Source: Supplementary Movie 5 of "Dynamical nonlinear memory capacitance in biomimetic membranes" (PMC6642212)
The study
The authors build an artificial, cell-free membrane by bringing together two lipid-coated water droplets (about 200 nL each) in oil. A planar lipid bilayer forms where they touch. They apply voltages across it, measure its electrical properties and image its geometry, comparing different oils.

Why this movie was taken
It records a membrane of the synthetic lipid DPhPC in decane oil while a sinusoidal voltage is applied; a companion movie uses hexadecane. The droplets contain 500 mM KCl and 10 mM MOPS, pH 7, and hold wire-type Ag/AgCl electrodes with agarose-coated ball ends. The view is bright-field from below, through a 4x objective; there are no fluorescent markers. The bilayer is seen edge-on between the droplets. Blue asterisks are overlaid; they are not explained, but probably mark the two ends of the interface used to measure its radius. Single panel, 100 frames. Voltage amplitude, frequency, frame interval and scale are not given for this movie.

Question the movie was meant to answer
Does the geometry of the interface between the droplets change while an oscillating voltage is applied, and if so, how and when?

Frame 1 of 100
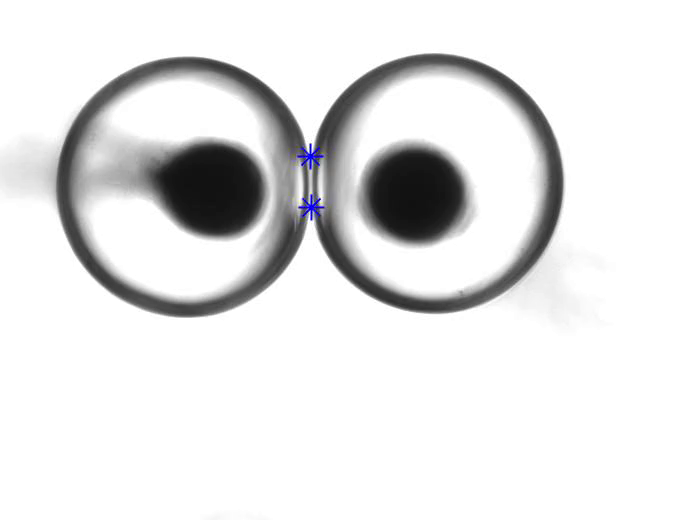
Two salt-water droplets in decane, each wrapped in a DPhPC monolayer, meet here at a small, flat contact, where the monolayers are expected to have zipped tail to tail into a bilayer. That bilayer is only nanometres thick, so bright-field shows the outline of the contact but not its thickness. The dark body inside each droplet is the agarose-coated electrode tip, which lets voltage be applied across the membrane.

The insulating bilayer between two conducting solutions acts as a capacitor. In other droplet bilayers, voltage lowers the effective membrane tension, so more monolayer zips together and the contact widens (electrowetting). It also squeezes the membrane thinner (electrocompression), partly by expelling oil. Both depend on voltage squared, so either polarity should drive the same change. The movie tests whether the width follows the oscillation or lags as lipid and oil rearrange.

At present the droplets remain nearly round and barely flattened against each other. The asterisks, if they mark the bilayer's ends, span about one-fifth of a droplet diameter, implying weak adhesion. This fits decane's known tendency to stay among the lipid tails, keeping the membrane thick and its tension high. One frame cannot show whether voltage is already acting.

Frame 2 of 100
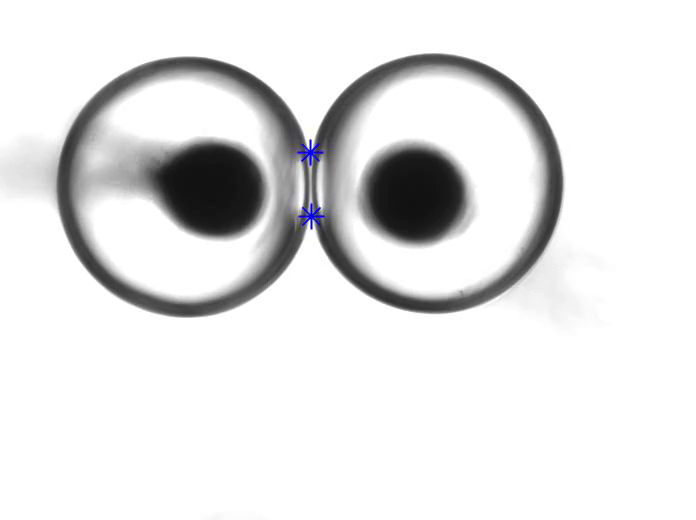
The membrane contact has widened, as expected if voltage is lowering bilayer tension and letting more of the two monolayers zip together at the rim. The droplets' facing edges run parallel over a longer stretch, and the oil-filled notches at both ends of the contact have narrowed, so this is real. Judged by those edges, the contact is nearly a fifth wider, roughly 1.4-fold in area if it is circular. The markers suggest a quarter, but the lower one in frame 1 sits inside the point where the edges part.

The rest of the droplets barely changes: their outlines and the electrode tips stay essentially in place. That fits electrowetting, because a contact this small can spread by flattening each droplet only slightly, with no need for the electrodes to push the droplets together. Lipid must rearrange at the rim and decane must be displaced as it advances, but no thinning of the membrane can be seen.

One step cannot separate a voltage response from continuing spontaneous zipping; repeated widening and narrowing would favour voltage. How much time passed in this step is also unknown, so its speed cannot be judged.

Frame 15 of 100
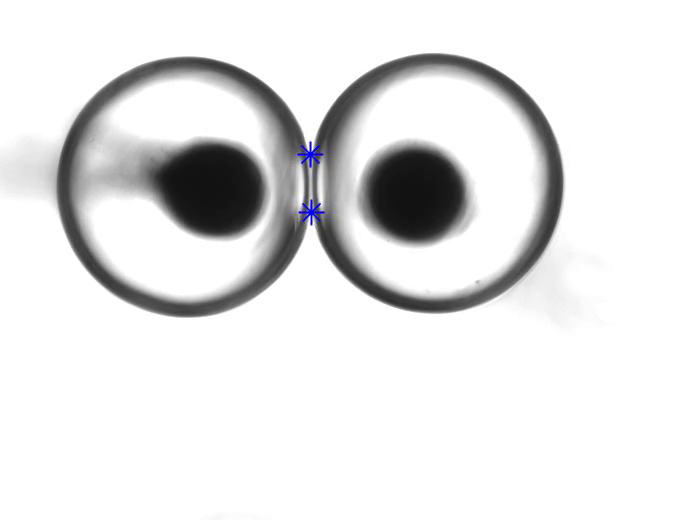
The bilayer contact is not spreading steadily: it widens a little more, then draws back by nearly a fifth, as expected if the rim unzips into two monolayers when voltage falls and bilayer tension recovers. The marked ends sit about 7% farther apart at frame 3 than at frame 2 and stay near that to frame 6. They then close step by step until frames 10 to 12, losing about a third of the area if the contact is circular. The oil-filled notches at both ends broaden as the markers close, so this is a real retreat and not marker scatter. By frame 15 the contact may be starting to widen again.

Frame 13 does not belong to this run. The contact there is suddenly a tenth wider for one frame, and a speck in one droplet, which had shifted abruptly between frames 2 and 3, is back where it was in frames 1 and 2. That image probably comes from the same earlier stretch, so its width is not a fast response, and time may be missing between frames 2 and 3.

The retreat argues against continuing spontaneous zipping as the explanation. The electrode tips and outer droplet outlines stay put, so the electrodes did not pull the droplets apart.

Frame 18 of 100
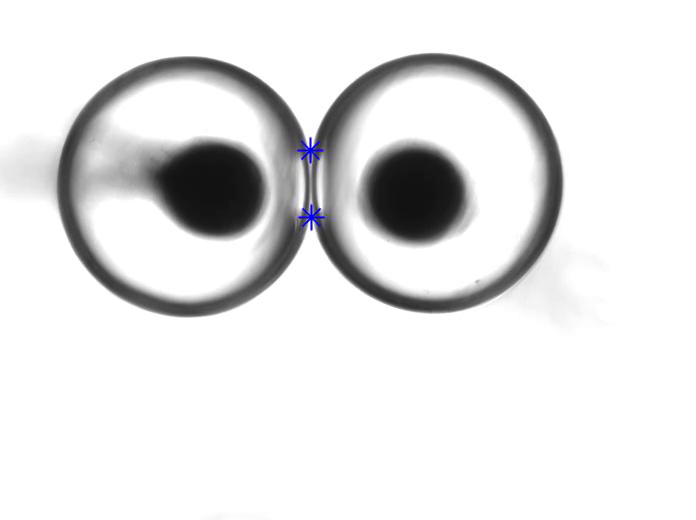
The bilayer is widening again, probably because voltage is once more lowering its tension and letting monolayer zip together at the rim. The marked ends move apart at every step from frame 15 to 18, by about 15% in total, which is roughly 1.3-fold in area if the contact is circular. Both ends advance by similar amounts, the oil-filled notches narrow, and the droplets' facing edges run close together over a longer stretch, so this steady run mirrors the earlier retreat.

The contact is now back near its width at frames 2 to 6, so the sequence of widening, retreat and re-widening favours a reversible voltage response over one-way spontaneous zipping. The steps become smaller, which could mean voltage nearing a peak or the rim approaching equilibrium against viscous drag; without the voltage trace, lag cannot be judged. The electrode tips stay put, so the electrodes are not pushing the droplets together.

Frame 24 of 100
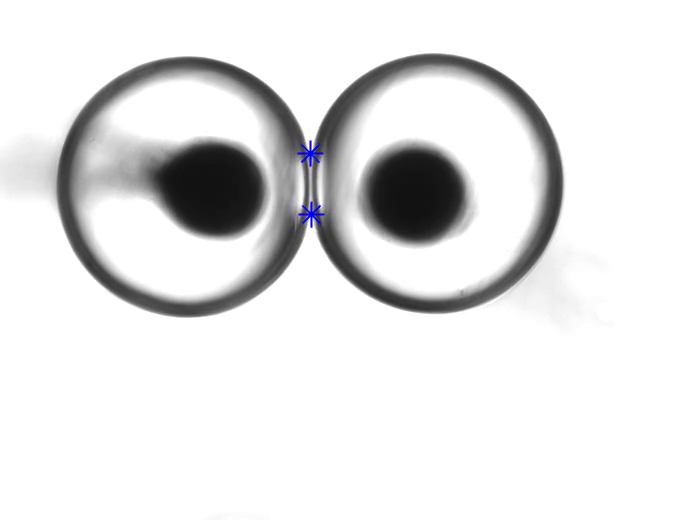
The bilayer reaches its widest extent so far and holds it, probably because voltage magnitude is near its peak and the forces zipping and peeling its rim nearly balance. The marked ends move apart by about 5% up to frame 20, stay level to frame 22, and close by only 1 to 2% at frame 23, within marker error. The electrode tips and outer droplet outlines stay put.

The drop of about a tenth at frame 24 should not be read as sudden unzipping. The contact in that image really is narrower, since its oil-filled notches are broader. But the speck, almost still until frame 23, is suddenly back where it lay in frames 1, 2 and 13. Frame 24 is therefore probably another image from that earlier stretch, slightly narrower than the one at frame 13. Frames 13 and 24 are 11 apart, which would suit images sorted into the wrong order. The plateau had not clearly ended at frame 23, so the second retreat has yet to be seen.

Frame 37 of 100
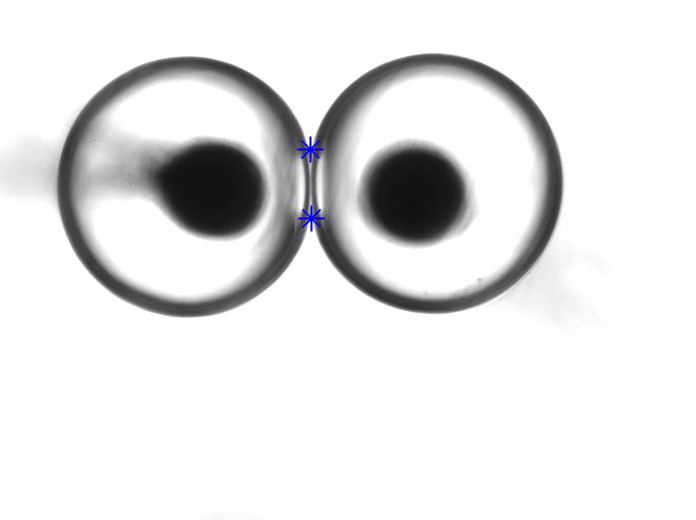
The bilayer goes through another cycle, probably unzipping at the rim as voltage magnitude falls and zipping again as it rises. Leaving out frame 35, the marked ends close by about a tenth from frame 26 to its narrowest near frames 29 to 31, then separate by about a fifth by frame 37, back to roughly the frame 20 to 23 width. Both ends move by similar amounts while the electrodes stay put. Narrow phases near frames 12 and 30, and broad ones near frames 5, 21 and 37, suggest a repeat of about 17 frames, which favours reversible electrowetting.

Frame 35 interrupts the widening only because it is another misplaced image: the speck again returns to its earliest position. Frames 2, 13, 24 and 35, each 11 apart, probably form one early stretch scattered by alphabetical file sorting, as when images 10, 11, 12 and 13 are filed among 100 to 130. Read together, they show the contact narrowing slightly from one to the next, which looks like a gradual early retreat and not four sudden jumps.

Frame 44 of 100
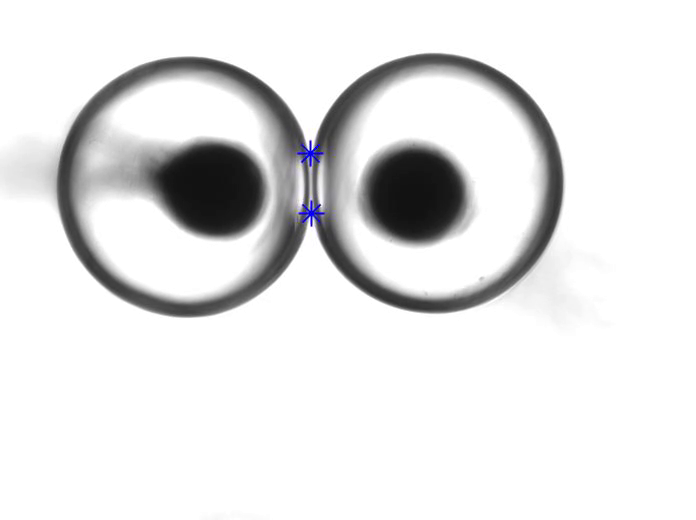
The bilayer has passed another widest phase and is drawing back, probably because voltage magnitude is falling, membrane tension is recovering and the rim is unzipping into two monolayers. The marked ends hold level from frame 37 to 39, then close steadily to frame 44, by about an eighth in all, or a quarter of the area if the contact is circular. Both ends retreat by similar amounts while the electrodes stay put, and the speck shows no jump, so this stretch can be read as a real, gradual retreat.

The broad phase comes about 17 frames after the one near frame 21, or about 15 images once the two misplaced ones are left out, and at a similar width. This strengthens the case for a repeating, reversible response, and the lack of net growth argues against lasting spreading from cycle to cycle. If the response follows voltage squared and the sine has no offset, one full voltage cycle would span about 30 images, though no voltage trace confirms this. Membrane thinning remains invisible.

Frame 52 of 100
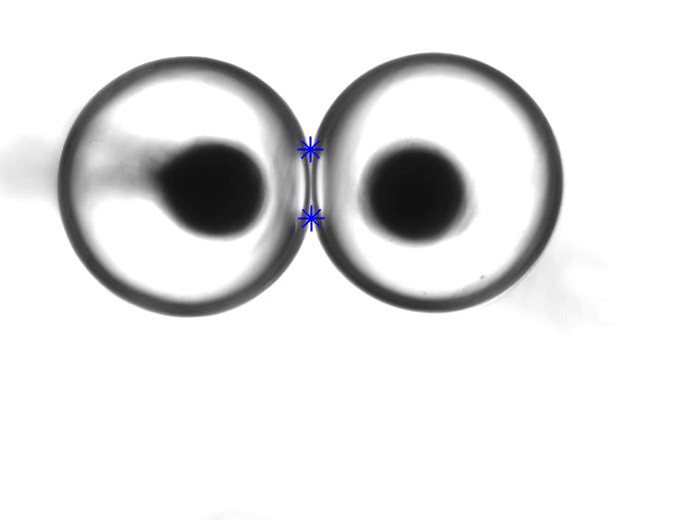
The bilayer completes its retreat, rests at its narrowest, then spreads again, probably because voltage magnitude has passed its minimum and is lowering membrane tension once more, so monolayer zips together at the rim. The marked ends close slightly by frame 45 and stay level at frames 47 and 48. They then separate by about a fifth by frame 52, roughly 1.5-fold in area if the contact is circular, with most of the gain between frames 49 and 51. Both ends advance while the electrodes stay put.

The narrow phase falls about 16 frames after the one near frame 31, where the proposed repeat placed it, and the width at frame 52 matches the last broad phase. This supports electrowetting that recovers each cycle. The spreading seems somewhat quicker than the preceding retreat; that could mean unzipping is slowed by oil and lipid re-entering the rim, but marker error could also explain so small a difference.

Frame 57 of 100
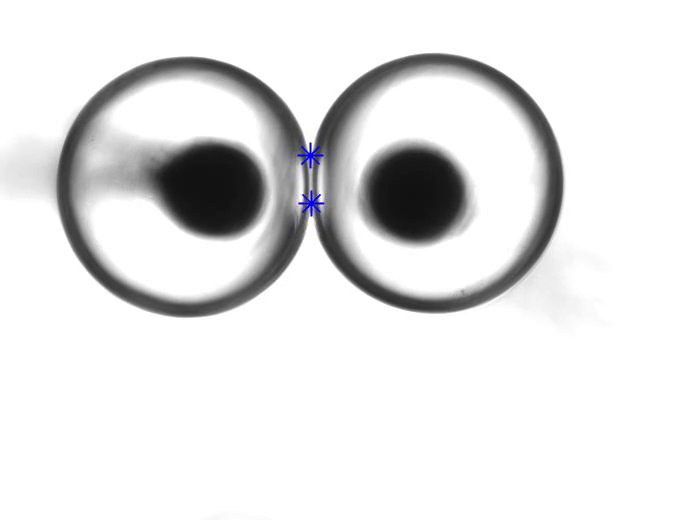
The bilayer holds its broad phase from frame 52 to 56, its width varying by only about 3%, probably because voltage magnitude is near its peak and the rim's spreading and unzipping forces nearly balance.

The 30% narrowing at frame 57 should not be read as sudden unzipping. The speck also jumps back there, and the frame falls on the 11-frame series of misplaced early images. Part of the drop is also marker error: the lower marker sits well inside the point where the droplets' edges part. Judged by those edges, the contact is about as wide as at frame 48, so it shows an ordinary narrow phase.

Put in sequence, the early images at frames 2, 13, 24, 35, 46 and 57 narrow a little each time, by about an eighth in all. That is one gradual retreat early in the recording, as the rim unzipped in an earlier cycle, and it reaches the same minimum as later ones. Leaving these images out, the later narrow phases are about 15 images apart. The repeat is therefore close to 15 images, and a full voltage cycle would span about 30.

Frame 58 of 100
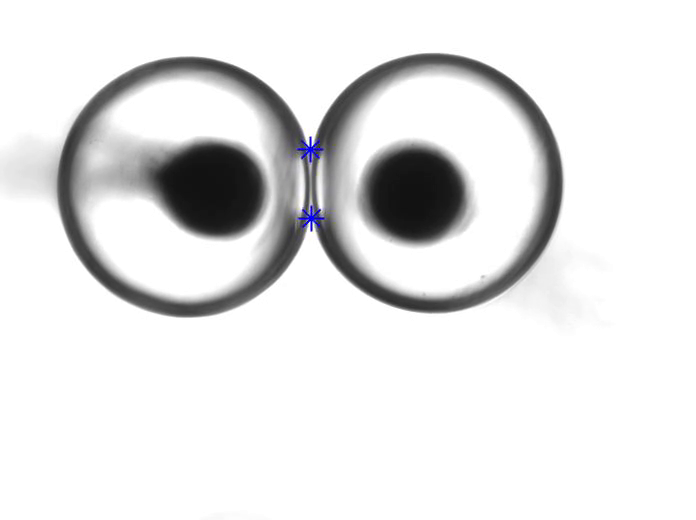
The bilayer is still in its broad phase, probably because voltage magnitude remains near its peak and keeps membrane tension low. The marked ends are about 44% farther apart than at frame 57, but this is not a sudden burst of zipping: it returns the contact to its frame 56 width. The speck also jumps back, as expected if frame 57 is a misplaced early image and frame 58 directly follows frame 56.

The contrast is still informative once the low marker in frame 57 is allowed for. Judged by where the droplets' edges part, the membrane here is about a fifth wider than in that narrow early state, or 1.5-fold in area if the contact is circular, which is the usual difference between a narrow and a broad phase. The electrodes stay put, which again fits spreading at the rim. Because this compares a narrow phase with a broad one, it does not by itself show lasting growth. The repeat of about 15 images predicts unzipping soon, with a minimum near frame 64.

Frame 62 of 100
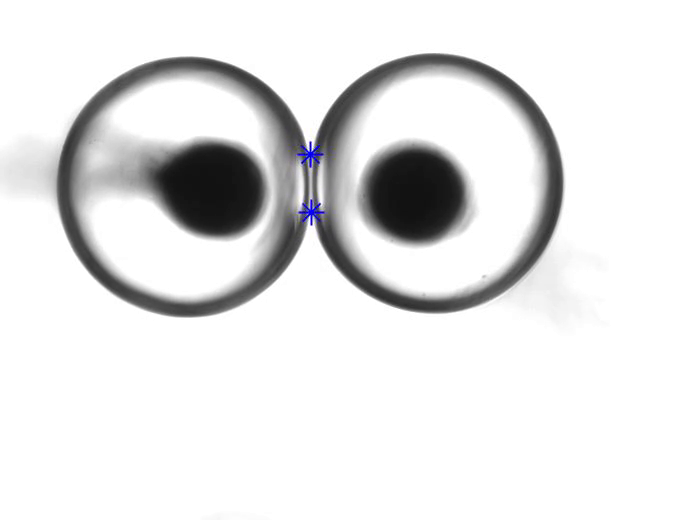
The bilayer is unzipping again, probably because voltage magnitude is falling, membrane tension is recovering, and rim membrane is separating back into two monolayers. The marked ends close at every step, by about a sixth in all, or roughly 30% of the area if the contact is circular. Both ends retreat by similar amounts while the electrodes stay put, and the speck makes no jump, so this looks like a continuous retreat rather than another misplaced image.

The narrowing starts when the proposed repeat of about 15 images predicted it, further supporting reversible electrowetting. The contact is already near the narrow width of frame 48, but whether it has reached its minimum is not yet clear. It closes about as fast as it spread between frames 48 and 52, which weakens my earlier suggestion that oil and lipid re-entering the rim make unzipping slower. Any lag behind voltage remains unknown without the voltage trace.

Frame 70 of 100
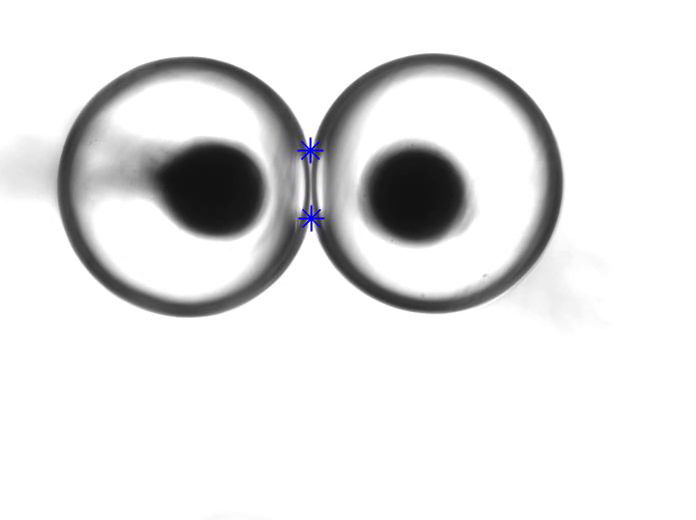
The bilayer reaches its narrowest phase and then spreads again, probably because voltage magnitude has passed through its minimum and is lowering membrane tension, so the monolayers zip together at the rim. The marked ends close by only a few per cent to frame 63 and are level at frame 65. The extra narrowing marked at frame 64 is not membrane movement: only the lower marker shifts, while the droplets' edges are unchanged from frame 63 to 65. Leaving out frame 68, where the speck's jump shows another early image, the ends then separate by about a fifth by frame 70, roughly 1.4-fold in area if the contact is circular. Both ends advance while the electrodes stay put.

The turning point falls where the 15-image repeat predicted, near frame 64, and the contact is almost back to its frame 58 width. This supports electrowetting that recovers each cycle without appreciable lasting growth. Judged by the droplets' edges, the minimum has the same width as the early narrow state at frames 57 and 68, so that early stretch gives no sign of a lasting spread since then.

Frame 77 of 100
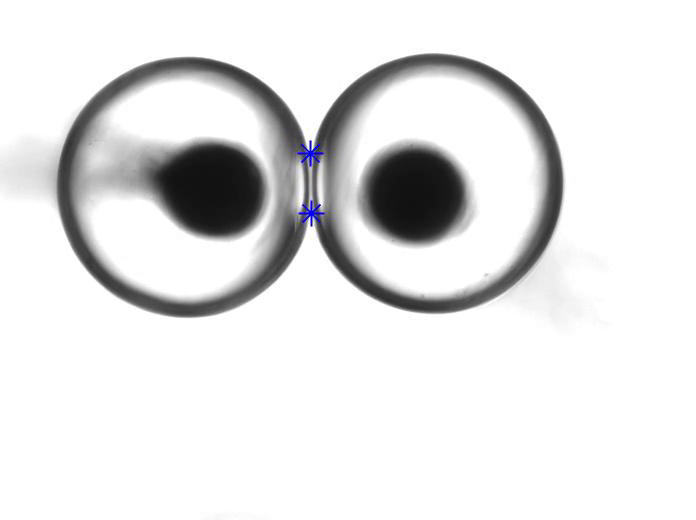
The bilayer passes through its broad phase and begins unzipping again, probably because voltage magnitude has peaked and is falling, so membrane tension recovers and the rim peels back into two monolayers. The marked ends stay within about 3% of each other's frame 70 spacing to frame 73, with a slight maximum near frame 72, then close steadily by about a seventh from that maximum, or roughly a quarter of the area if the contact is circular. Both ends retreat by similar amounts while the electrodes and outer droplet outlines stay put.

The retreat is gradual and still under way at frame 77, so the narrowest phase has probably not been reached. The broad phase fits the 15-image repeat and is close to the frame 58 width, which again argues against lasting growth at this stage. The repeat predicts a minimum near frame 81; frame 79 should be read cautiously, because the sorting would place another early image there.

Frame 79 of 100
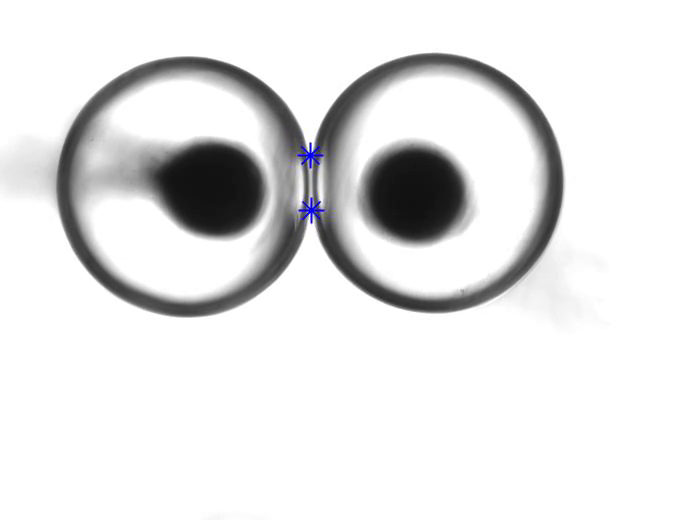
The bilayer keeps unzipping slowly to frame 78, probably because voltage magnitude is still falling and membrane tension recovering: the marked ends close by about 3 to 4% while the electrodes and the speck stay put. This step alone is near marker error, but it continues the steady retreat since frame 72.

The further narrowing at frame 79, to about 8% below frame 77, should not be added to that retreat. The speck is displaced there, as predicted for another early image. As an early state, it is useful: judged by the droplets' edges, it follows frames 57 and 68 at almost the same width, about an eighth narrower than frame 2. The early images therefore show the rim unzipping gradually and then resting at a minimum, much as it does in the later cycles. The present cycle's minimum is still unseen; the repeat puts it near frame 81.

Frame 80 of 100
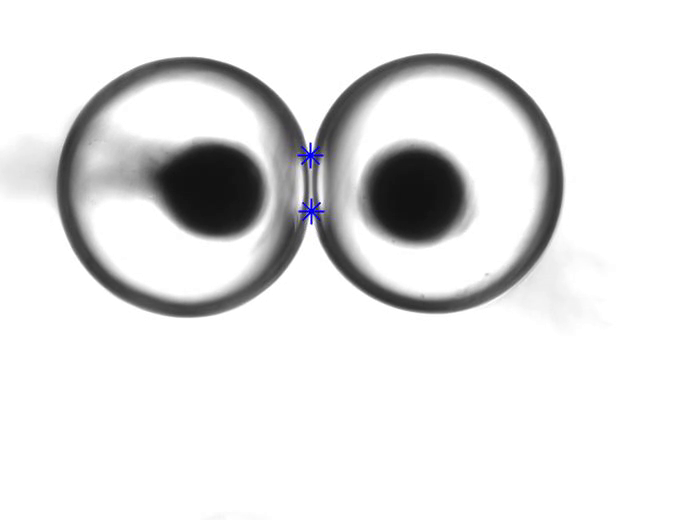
The bilayer is probably finishing its retreat, as voltage magnitude nears its minimum and membrane tension recovers. The proper comparison is with frame 78, because frame 79 is probably an early image, and the specks change position again here, as expected on returning to the later sequence. From frame 78 to 80 the marked ends close by about 4%, leaving the contact roughly a fifth narrower than at its frame 72 maximum, much as in the last narrow phase. The electrodes stay put. This fits the minimum predicted near frame 81, but the turn is not yet visible.

The 1 to 2% widening from frame 79 is within marker error and is not zipping. It does show that the membrane's narrow phase was about this wide early in the recording too, so it closes as far now as it did then. That argues against lasting spread between the two stretches.

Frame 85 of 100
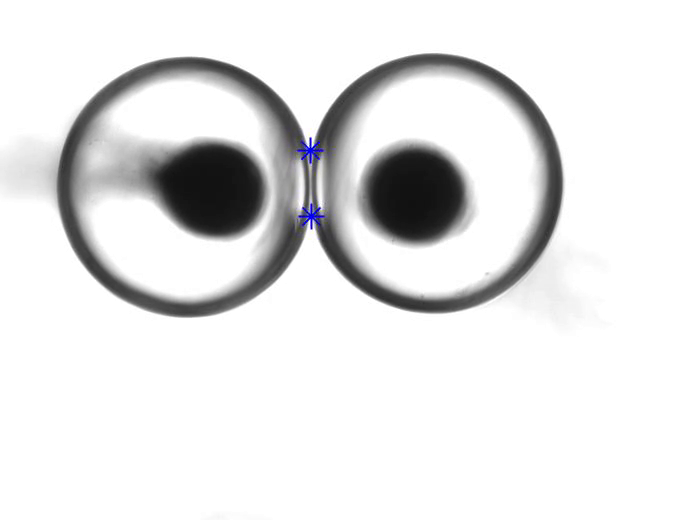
The bilayer has turned from unzipping to zipping, probably because voltage magnitude has passed its minimum and is lowering membrane tension again, letting the rim draw in more of the two monolayers. The marked ends stay level at frames 80 and 81, then separate at every step, by nearly a fifth at frame 85, or about 1.4-fold in area if the contact is circular. Both ends advance by similar amounts while the electrodes stay put and the specks make no jump, so this is a continuous spread.

The turn falls where the 15-image repeat predicted, near frame 81, and the contact is within roughly 6% of its frame 72 maximum and still widening. Successive broad and narrow phases have been much alike. If they alternate between the two polarities, that fits a voltage-squared response with little offset, though polarity is unrecorded here. Membrane thinning remains invisible, and frame 90 needs caution, because the sorting would put another early image there.

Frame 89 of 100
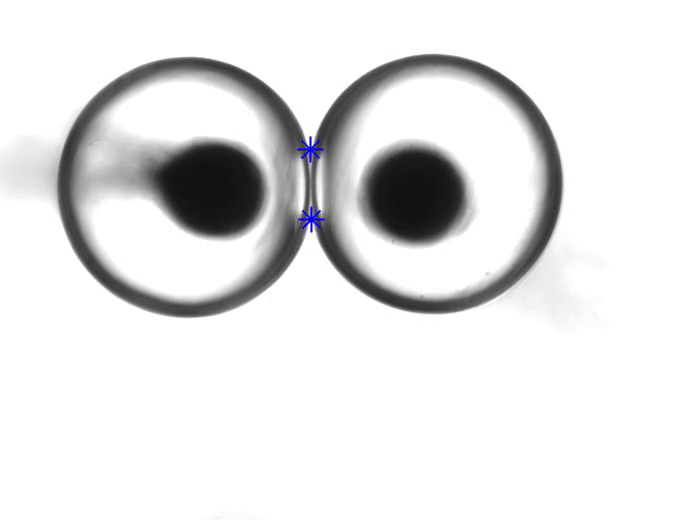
The bilayer finishes spreading and settles into its broad phase, probably because voltage magnitude is near its peak and the forces zipping and peeling its rim nearly balance. The marked ends separate by about 8% from frame 85 to 88, each step smaller than the last. The 1 to 2% closure at frame 89 is within marker error, so it does not yet show unzipping. The net gain is about 6%, or roughly an eighth in area if the contact is circular. The electrodes stay put.

Most of this gain is at one end of the contact, which could be uneven zipping or marker placement. The peak follows the frame 72 maximum by about 15 images once the file order is corrected, at nearly the same width, again supporting recovery each cycle without appreciable growth. Spreading took about seven images from the frame 81 minimum, roughly half the repeat, so zipping and unzipping probably take similar times.

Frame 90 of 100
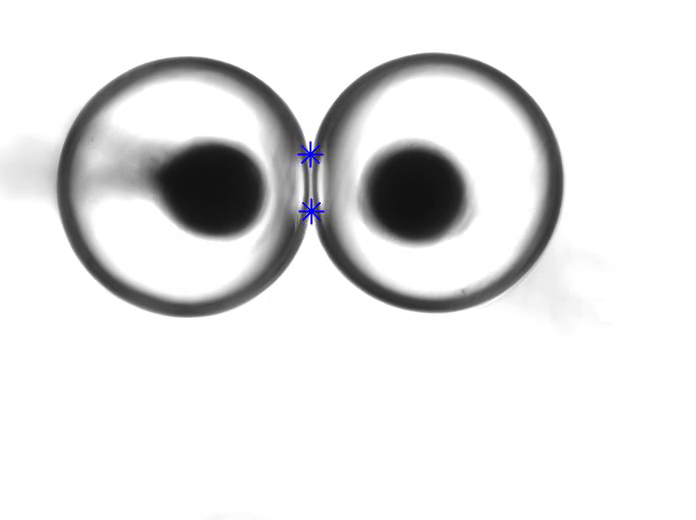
The bilayer's sudden narrowing is probably not unzipping in the present cycle but a return to the early stretch of the recording, as predicted. The specks jump again, while the electrodes stay put. The marked ends are about a fifth closer than at frame 89, roughly a third less area if the contact is circular, and the droplets' facing edges are less closely pressed together, so the difference is not only marker placement.

Placed in its proper order, this image follows the early one at frame 79. Its contact is 3 to 4% wider, near marker error, but the oil-filled notches at its ends have also narrowed slightly, so the rim was probably just starting to zip again after the early minimum. The early images together therefore show a gradual retreat, a short rest and the first hint of re-spreading, as in the later cycles. The early minimum is also about as wide as the one at frame 80, so the narrow phase shows no lasting change between the two stretches.

